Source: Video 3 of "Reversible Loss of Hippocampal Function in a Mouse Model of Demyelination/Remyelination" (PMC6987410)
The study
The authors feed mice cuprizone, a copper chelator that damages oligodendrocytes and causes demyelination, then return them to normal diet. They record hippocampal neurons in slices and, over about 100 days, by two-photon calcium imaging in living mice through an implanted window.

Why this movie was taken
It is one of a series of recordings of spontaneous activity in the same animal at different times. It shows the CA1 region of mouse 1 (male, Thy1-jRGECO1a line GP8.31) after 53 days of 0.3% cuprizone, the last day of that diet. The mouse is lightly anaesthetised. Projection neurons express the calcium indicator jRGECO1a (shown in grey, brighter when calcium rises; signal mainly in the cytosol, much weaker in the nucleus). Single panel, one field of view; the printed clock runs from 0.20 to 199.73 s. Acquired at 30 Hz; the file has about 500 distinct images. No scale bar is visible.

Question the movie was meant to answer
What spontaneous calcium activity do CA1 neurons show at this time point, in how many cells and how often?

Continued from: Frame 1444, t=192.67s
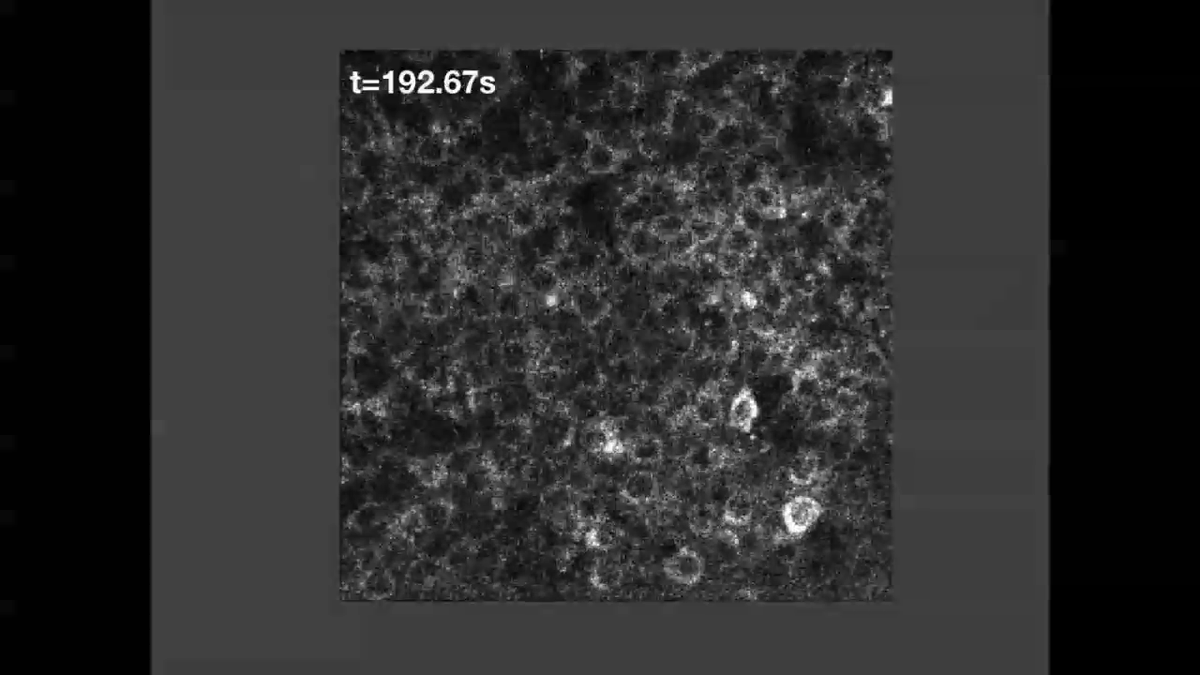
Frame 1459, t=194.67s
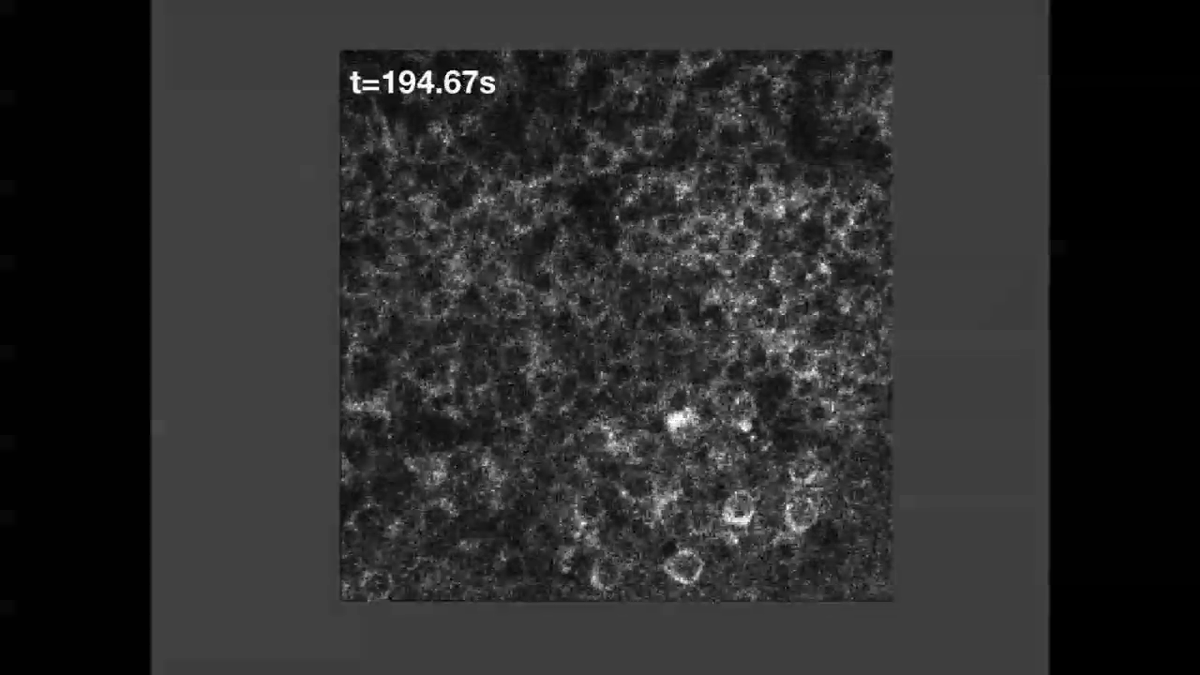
One loose CA1 cluster clears its calcium, and a different set of neurons activates about a second later. The intensely bright soma loses most of its signal within 0.8 s, and the gap cell dims over a similar time to a faint outline, so its full-body event was shorter than the 2 s plateau near 117 s. One compact spot vanishes within 0.4 s while another is still bright at 193.07 s, so these cells again stopped firing at different times.

After near-rest through 194.27 s, three cells rise within 0.4 s: a compact patch beside the gap cell, the soma with a bright cap at one pole, and the bottom ring, which is only weakly raised. All three have fired before, and the patch and bottom ring also rose together at 121.4 s. This fits brief shared input, perhaps from CA3, to this part of the sheet. Chance remains possible with only three cells, and fewer sites rise together here than at 90.5 s. Most neighbours stay dim, so inhibition or weak drive probably keeps them below threshold.

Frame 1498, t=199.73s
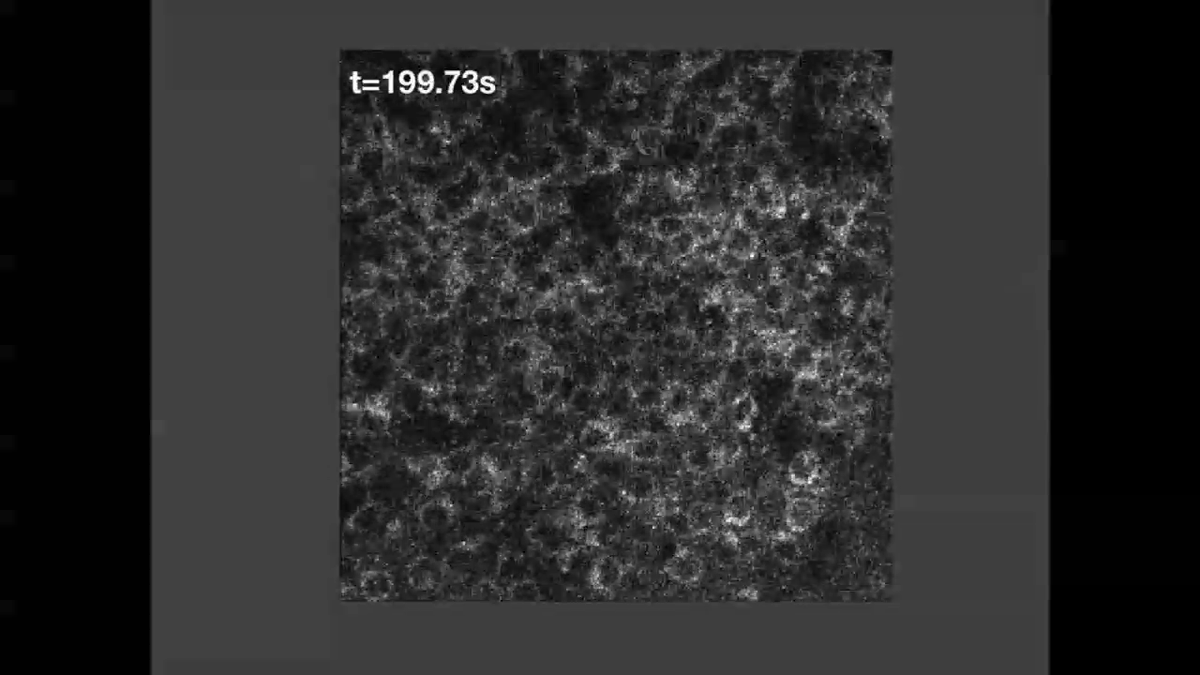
The CA1 cluster does not stop with its first three cells but passes to new ones for another 3.5 s, ending in near-rest. Two touching patches low in the sheet brighten by 195.07 s. As the compact patch and capped soma fade, a crescent-shaped soma below the dark gap is bright at 195.47 s. By 196.27 s it is a weak ring, while the soma touching it is intensely bright, then weak by 197.47 s. A lag of about 0.8 s is far longer than synaptic or gap-junction delays, so these neighbours probably fired separate bursts. The spot beside the gap is bright from 196.6 s, with only a modest rise in the gap soma. A cell cut by the field edge follows at 197.47 s, and a soma at the opposite side, last strong near 66 s, at 197.87 s.

This drawn-out sequence weakens the case for one brief shared input made at 194.67 s as the whole explanation; repeated events, slow common drive or chance must account for the later cells.

Over 200 s, this mouse's CA1 thus retains sparse activity that rotates among a limited set of neurons, many of which return, while most of the sheet stays silent. Without a baseline, this movie cannot show whether cuprizone changed it.

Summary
CA1 pyramidal neurons fire when excitation outweighs local inhibition. Spikes admit calcium, which brightens jRGECO1a in the cytosol around a darker nucleus. Pumps and exchangers then clear it; strong transients typically halved in about 0.6 s. Throughout the movie, activity moved between single neurons and small groups drawn from a limited set of cells, while most of the sheet stayed dim. Loose clusters appeared near 1–2, 17–19, 27–29, 35–37, 54–57, 65–67, 80, 90–92, 100–102, 120–122, 131–133, 137–138, 141–145, 159–164, 187–189 and 192–198 s. Most passed from cell to cell over one to several seconds, but at 90.53 s several cells rose within about 0.4 s. Near-quiet spells separated them, for example around 10–14, 20–26, 82–84 and 150–154 s. The soma beside the dark gap returned repeatedly, with whole-body events near 54, 80, 117, 138 and 192 s and weaker ones near 1.5, 24 and 37 s. The sheet looked similarly near rest at 0.20, 83.73, 123.80 and 199.73 s, so nothing suggests a lasting calcium rise or spreading, seizure-like activity.

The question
This movie answers largely, within its 0.4 s sampling. About 50–60 distinct structures showed strong transients in 200 s, usually none to three at a time and about seven at most, near 192.7 s. Roughly half to two-thirds were active more than once, and 10 to 18 at least five times, depending on how strictly events and touching structures are counted. The bottom ring, for example, was strong at about 18, 28, 54, 65, 121, 131–132 and 176 s. Active structures averaged about three to four events in 200 s, but some patches never resolved into somata and brief events between images are lost, so exact rates need the full 30 Hz traces. Measured identically, another CA1 movie of this mouse five days later (58 days) had four to five times more active area on average, and about four times more active structures. One from mouse 5 was similarly busier. This field is therefore unusually quiet, but differences in field, focus, indicator brightness or anaesthetic depth could contribute, and anaesthetics alone reduce CA1 spiking (PMC8016109). One time point cannot show a cuprizone effect.

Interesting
First, activity was confined to repeat participants: the same somata and patches returned many times while neighbours with visible resting rings stayed dark. They may be intrinsically excitable, strongly driven or simply better focused. I am confident that they repeat, less so why. Tracking them across sessions and targeted patch recording could separate these causes.

Second, cells overlapped in time more than expected: shifting each structure's events randomly in time gave less clustering of onsets than observed. The onsets at 90.53 s could reflect a brief population event, whereas touching somata near 195.5 and 196.3 s peaked about 0.8 s apart. Shared slow drive plus occasional brief events could explain both. Confidence is moderate for the excess, low for its cause. Local field potential and awake recordings would test it.

Third, a compact spot touching the gap soma behaved independently of it: bright with the soma dim at 76.5, 149 and 187–189 s, dark with the soma bright at 54.5, 80.13 and 117.40 s, and both bright at 138.2 s. It is probably a neighbouring cell or process, with moderate to high confidence that it is separate. Its signal should not be counted as the soma's firing; multi-plane imaging or sparse labelling would identify it.

